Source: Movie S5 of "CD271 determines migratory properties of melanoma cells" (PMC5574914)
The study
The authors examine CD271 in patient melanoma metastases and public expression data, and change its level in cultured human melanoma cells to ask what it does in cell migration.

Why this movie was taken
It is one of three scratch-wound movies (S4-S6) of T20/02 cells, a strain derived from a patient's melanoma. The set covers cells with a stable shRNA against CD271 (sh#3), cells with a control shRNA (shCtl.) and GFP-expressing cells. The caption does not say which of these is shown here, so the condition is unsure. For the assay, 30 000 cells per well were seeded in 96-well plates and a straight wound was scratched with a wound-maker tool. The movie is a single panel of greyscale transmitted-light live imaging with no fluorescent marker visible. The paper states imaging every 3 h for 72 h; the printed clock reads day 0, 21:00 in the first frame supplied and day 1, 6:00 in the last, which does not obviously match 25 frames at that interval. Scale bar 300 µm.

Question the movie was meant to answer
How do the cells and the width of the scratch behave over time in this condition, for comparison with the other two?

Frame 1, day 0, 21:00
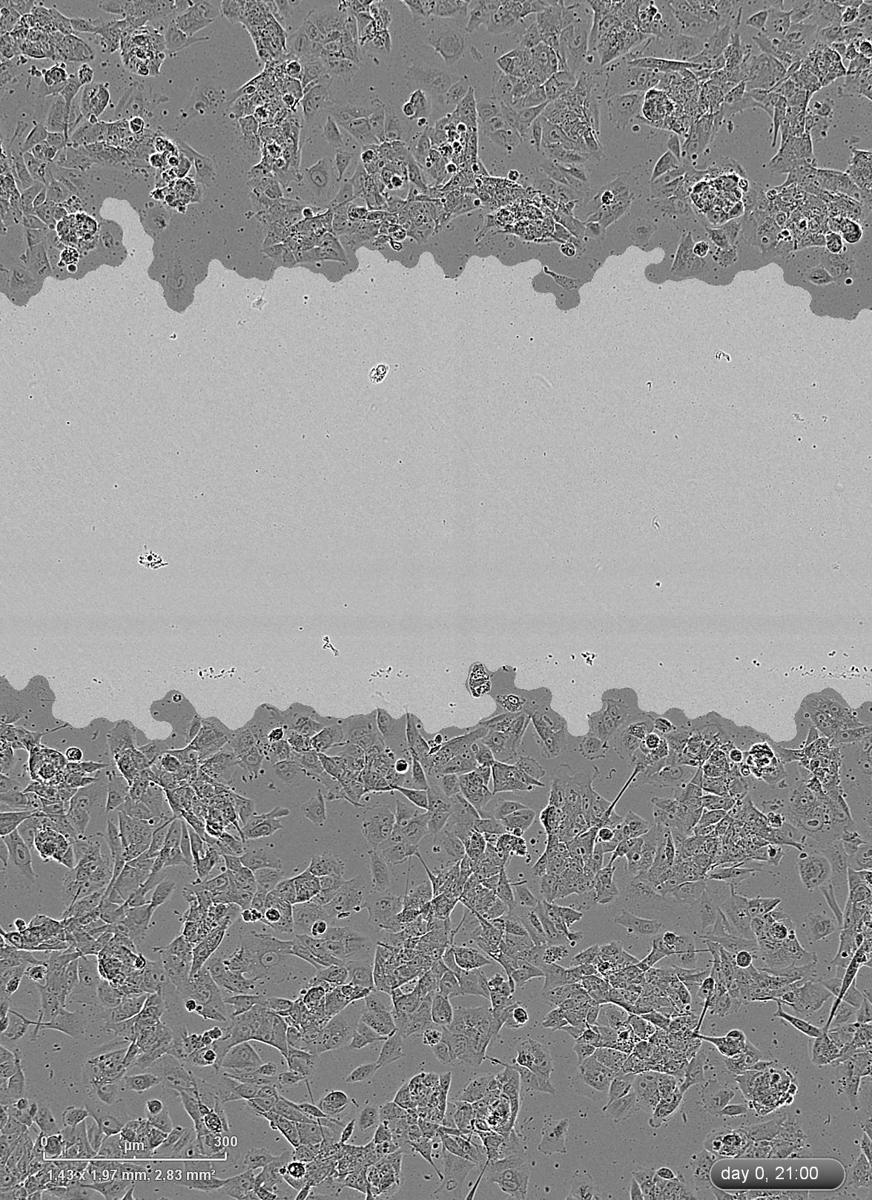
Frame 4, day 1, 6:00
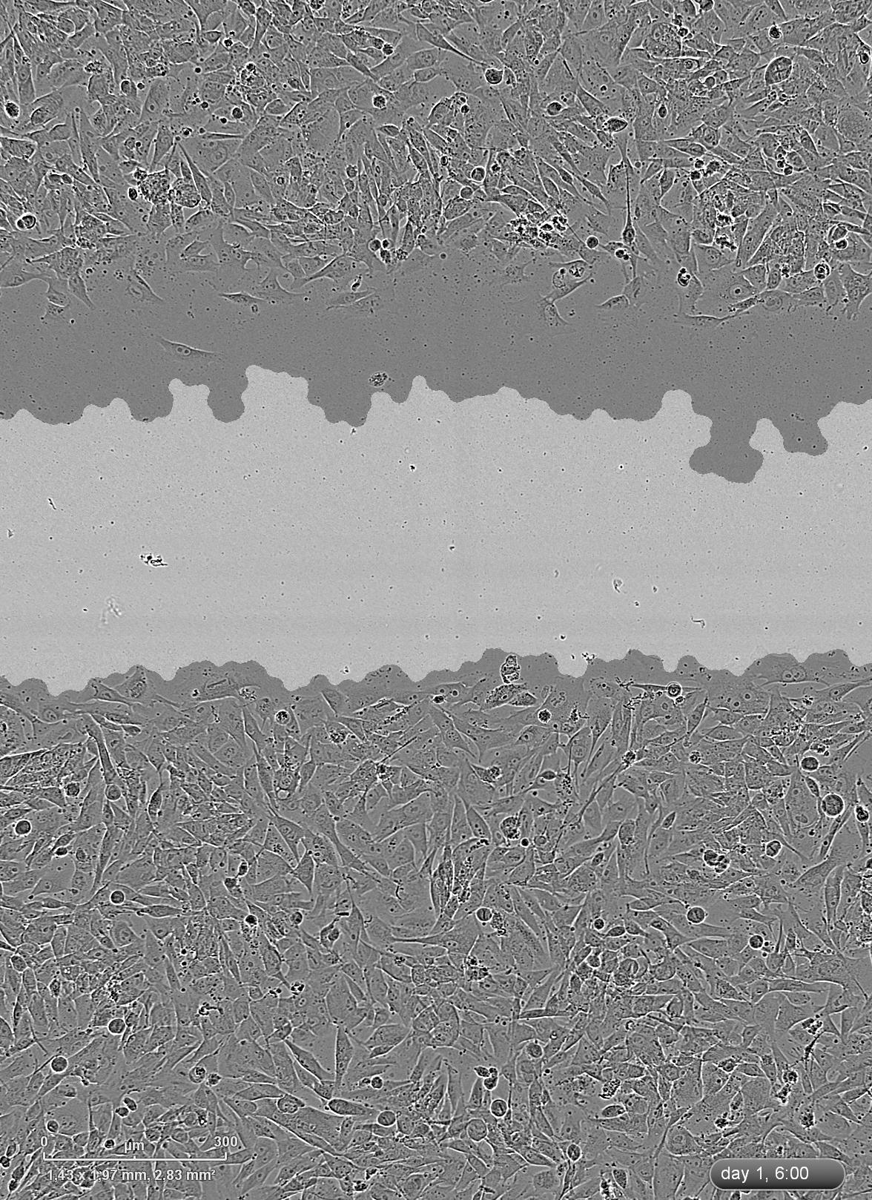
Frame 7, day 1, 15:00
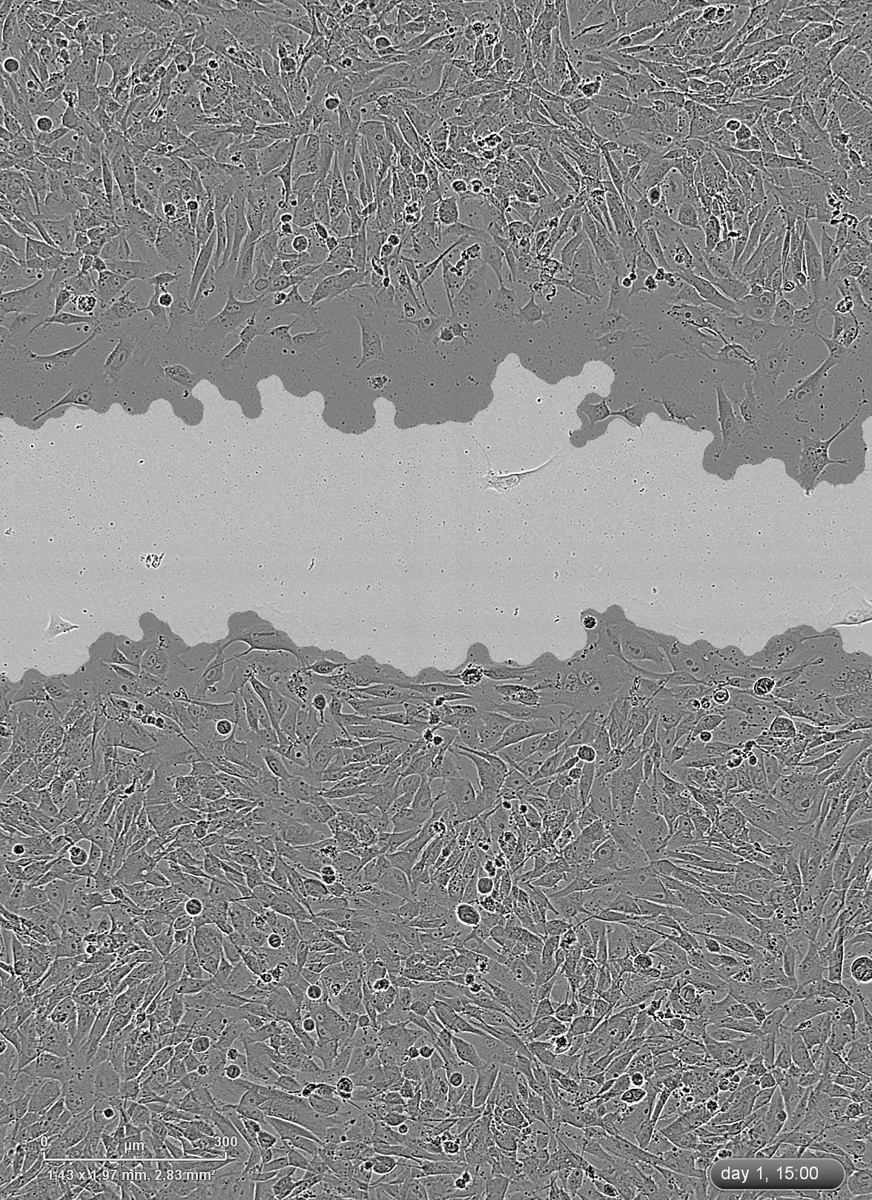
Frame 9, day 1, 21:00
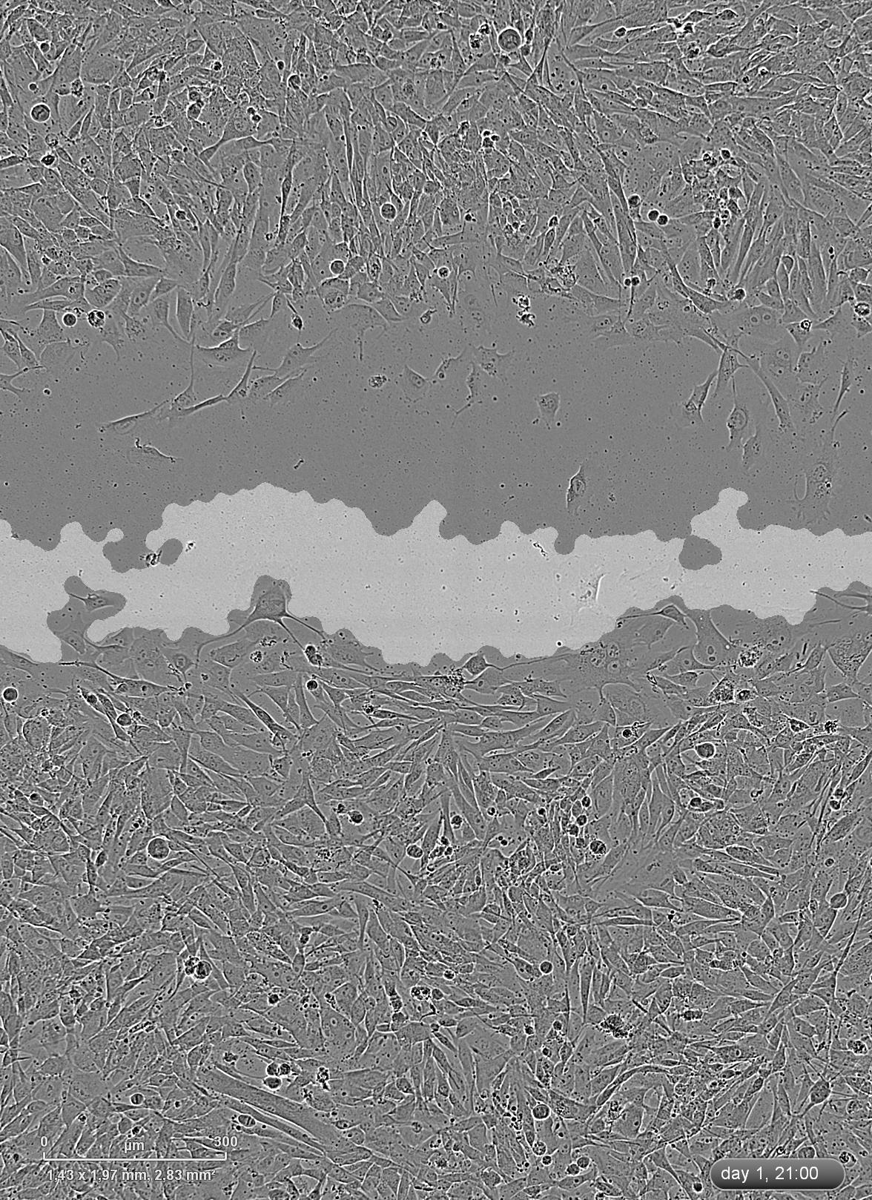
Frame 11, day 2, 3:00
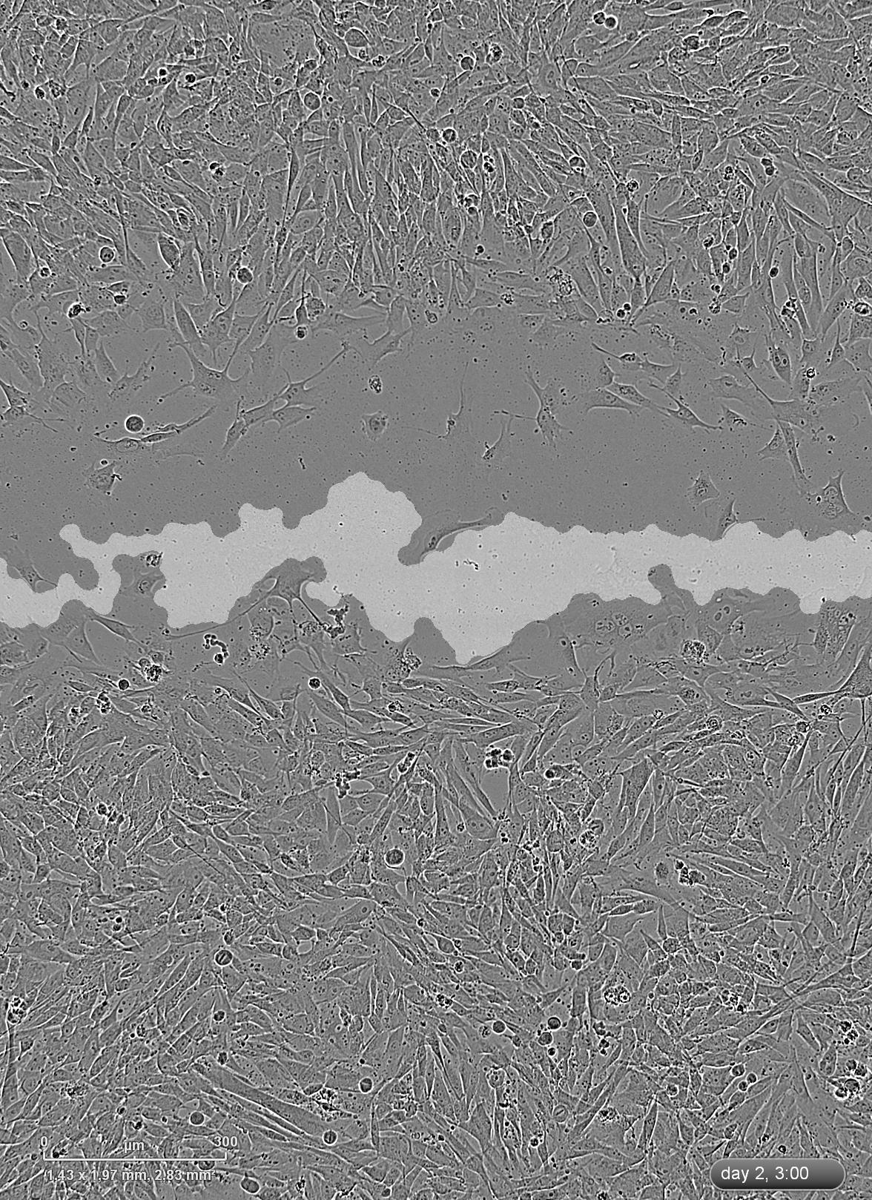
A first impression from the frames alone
The analysis mask shrinks and vanishes while the wound is still wide open. Seen: between frames 3 and 4 the masked wound narrows abruptly on the upper side although the cells there barely move. By frame 9 much bare substrate lies outside the mask and some obvious cells lie inside it. At frame 12 the mask is gone, yet the dense layers are still about 550 µm apart with only scattered scouts between them. Inference: if the same mask fed the wound-width measurement, this well would be scored as closed far too early, and the error would depend on how sparsely cells infiltrate. A condition with dispersed scouts could then look faster than one advancing as a sheet. The overlay may simply not have been exported after frame 11, and whether it was used for the published numbers is not known here.

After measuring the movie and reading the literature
Software outline closes a wound still visibly open
In one control melanoma wound the software outline of the gap shrinks too fast and is gone at 33 hours although about half of the original bare area is still empty, whereas in the one knockdown wound shown the outline follows the cells closely.

What is missing comes first. There is one control well and one knockdown well with a mask, no per-well data, and no description of the width measurement in the text I read. The effect on the published averages therefore cannot be tested.

Scratch assays turn migration into the width of a gap. That is simple for cells advancing as a sheet and hard when single cells crawl ahead of a loose layer, as in Movie S5. By match to Fig. 3B, S5 is the control-shRNA well and S4 the CD271 knockdown.

The observation is correct. Between frames 3 and 4 the upper mask edge drops by a median 154 µm in every column, the lower edge moves 13 µm and the upper dense front about 33 µm. The area left out is bare, up to 256 µm from any cell. With one segmentation for both movies, frame 9 (24 h) has 442-545 µm bare against a mask of 162 µm; frame 12 has 328-461 µm, about half the start, against none.

In S4 the mask holds 90-100% of the bare area in 25 of 25 frames and lies 7-13 µm from cells. The fault is thus confined to S5's upper front. Isolated cells alone do not cause it, as S4 has some. I tested whether different settings are needed: a single over-sensitive rule that keeps the largest bare region matches S4 (overlap 0.97) and deflates S5 to 132 µm at frame 12, but matches S5 only at 0.71 and misses the abrupt first jump. A loose front plus a sensitive mask is plausible; the real algorithm is unknown.

Fig. 3B prints these masks, and one control curve ends at exactly zero without spread, so they were probably measured. Several facts speak against a large effect. The plotted 24 h control means, read by eye, are about 300 and 405 µm, wider than this well's mask. The reported 1.3-fold difference at 24 h agrees with my 1.35 (665/493 µm). At 48 h I get 2.3-fold (1.8-3.2 across thresholds) against 3.9 reported; at 72 h 5.4-fold (3.1-17) against 9.8, within my range.

In this pair the biological direction survives: knockdown leaves 471-550 µm bare in the last frame, control 28-178 µm. What changes is the timing: this control well is not closed at 33 h and still has 182-348 µm bare at 48 h. Threshold-dependent fronts and failing masks are known (PMC3691172; PMC7991799). This is a caution about one printed well, not new biology.

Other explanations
1. Overlay not exported after frame 11 (about 7% as full explanation): cannot explain frames 4-11; S4 keeps its overlay to frame 25 and Fig. 3B prints the 48 h control unmasked. It could explain frame 12 itself.
2. Mask right, band filled by thin lamellae or faint cells (under 3%): band noise 4.0-4.8 equals masked bare substrate, and most of the band was masked at frame 3. Against me: in raw rows 390-450 noise rose 4.36 to 5.04 at frame 4, and excluded bare areas are slightly noisier than masked ones (4.39 against 4.10).
3. Displayed mask is not the one measured (about 25%): cannot be excluded; late zeros argue against.
4. Different settings for control and knockdown (about 20%): edge stand-off differs even at frame 1 (25/14 µm in S5, 9/7 in S4); but a single setting can give the pattern in part, so it is not needed.
5. The control-knockdown difference is only a mask artefact (under 3% for this pair): one segmentation gives 28-178 µm bare in control and 471-550 µm in knockdown at the last frame (1 well each).

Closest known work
Nearest: PMC3691172 (opened at passages): 3T3 barrier assays; the detected edge is a 1-5% density contour, spreading estimates vary up to 25% with threshold and more at later times. Same: ill-defined edge in sparse fronts. New here: only the instance, a mask lost while about half the gap is bare in a printed control, with a good mask in its comparison well.
PMC7991799 (opened at passages): automated wound masks fail in about 5% of images, mainly after 15 h, with floating debris and crawling cells. Same failure type; other lines and software.
PMC4506581 (opened at passages): IncuCyte scratch images analysed by separate edge detection; not this error.
PMC4208362 (opened at passages): limits of leading-edge data.
No re-analysis of PMC5574914 turned up in 7 searches.

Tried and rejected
Background noise as sole cause: S4 has the same or higher noise with a good mask; noise is a little higher in S5's upper half and rose in one raw band at frame 4, so a contribution is possible. Scouts as sole cause: S4 also has isolated cells. GFP movie S6 as absolute reference: bare width at frame 12 is 399, 467 or 557 µm by threshold, similarly open but imprecise and another population. Simple rules reproduce S5 only partly. The clock reset at frame 18 comes with a shading change in S4 and S5, after the events here; a 3 h step would fit 72 h but is not shown.

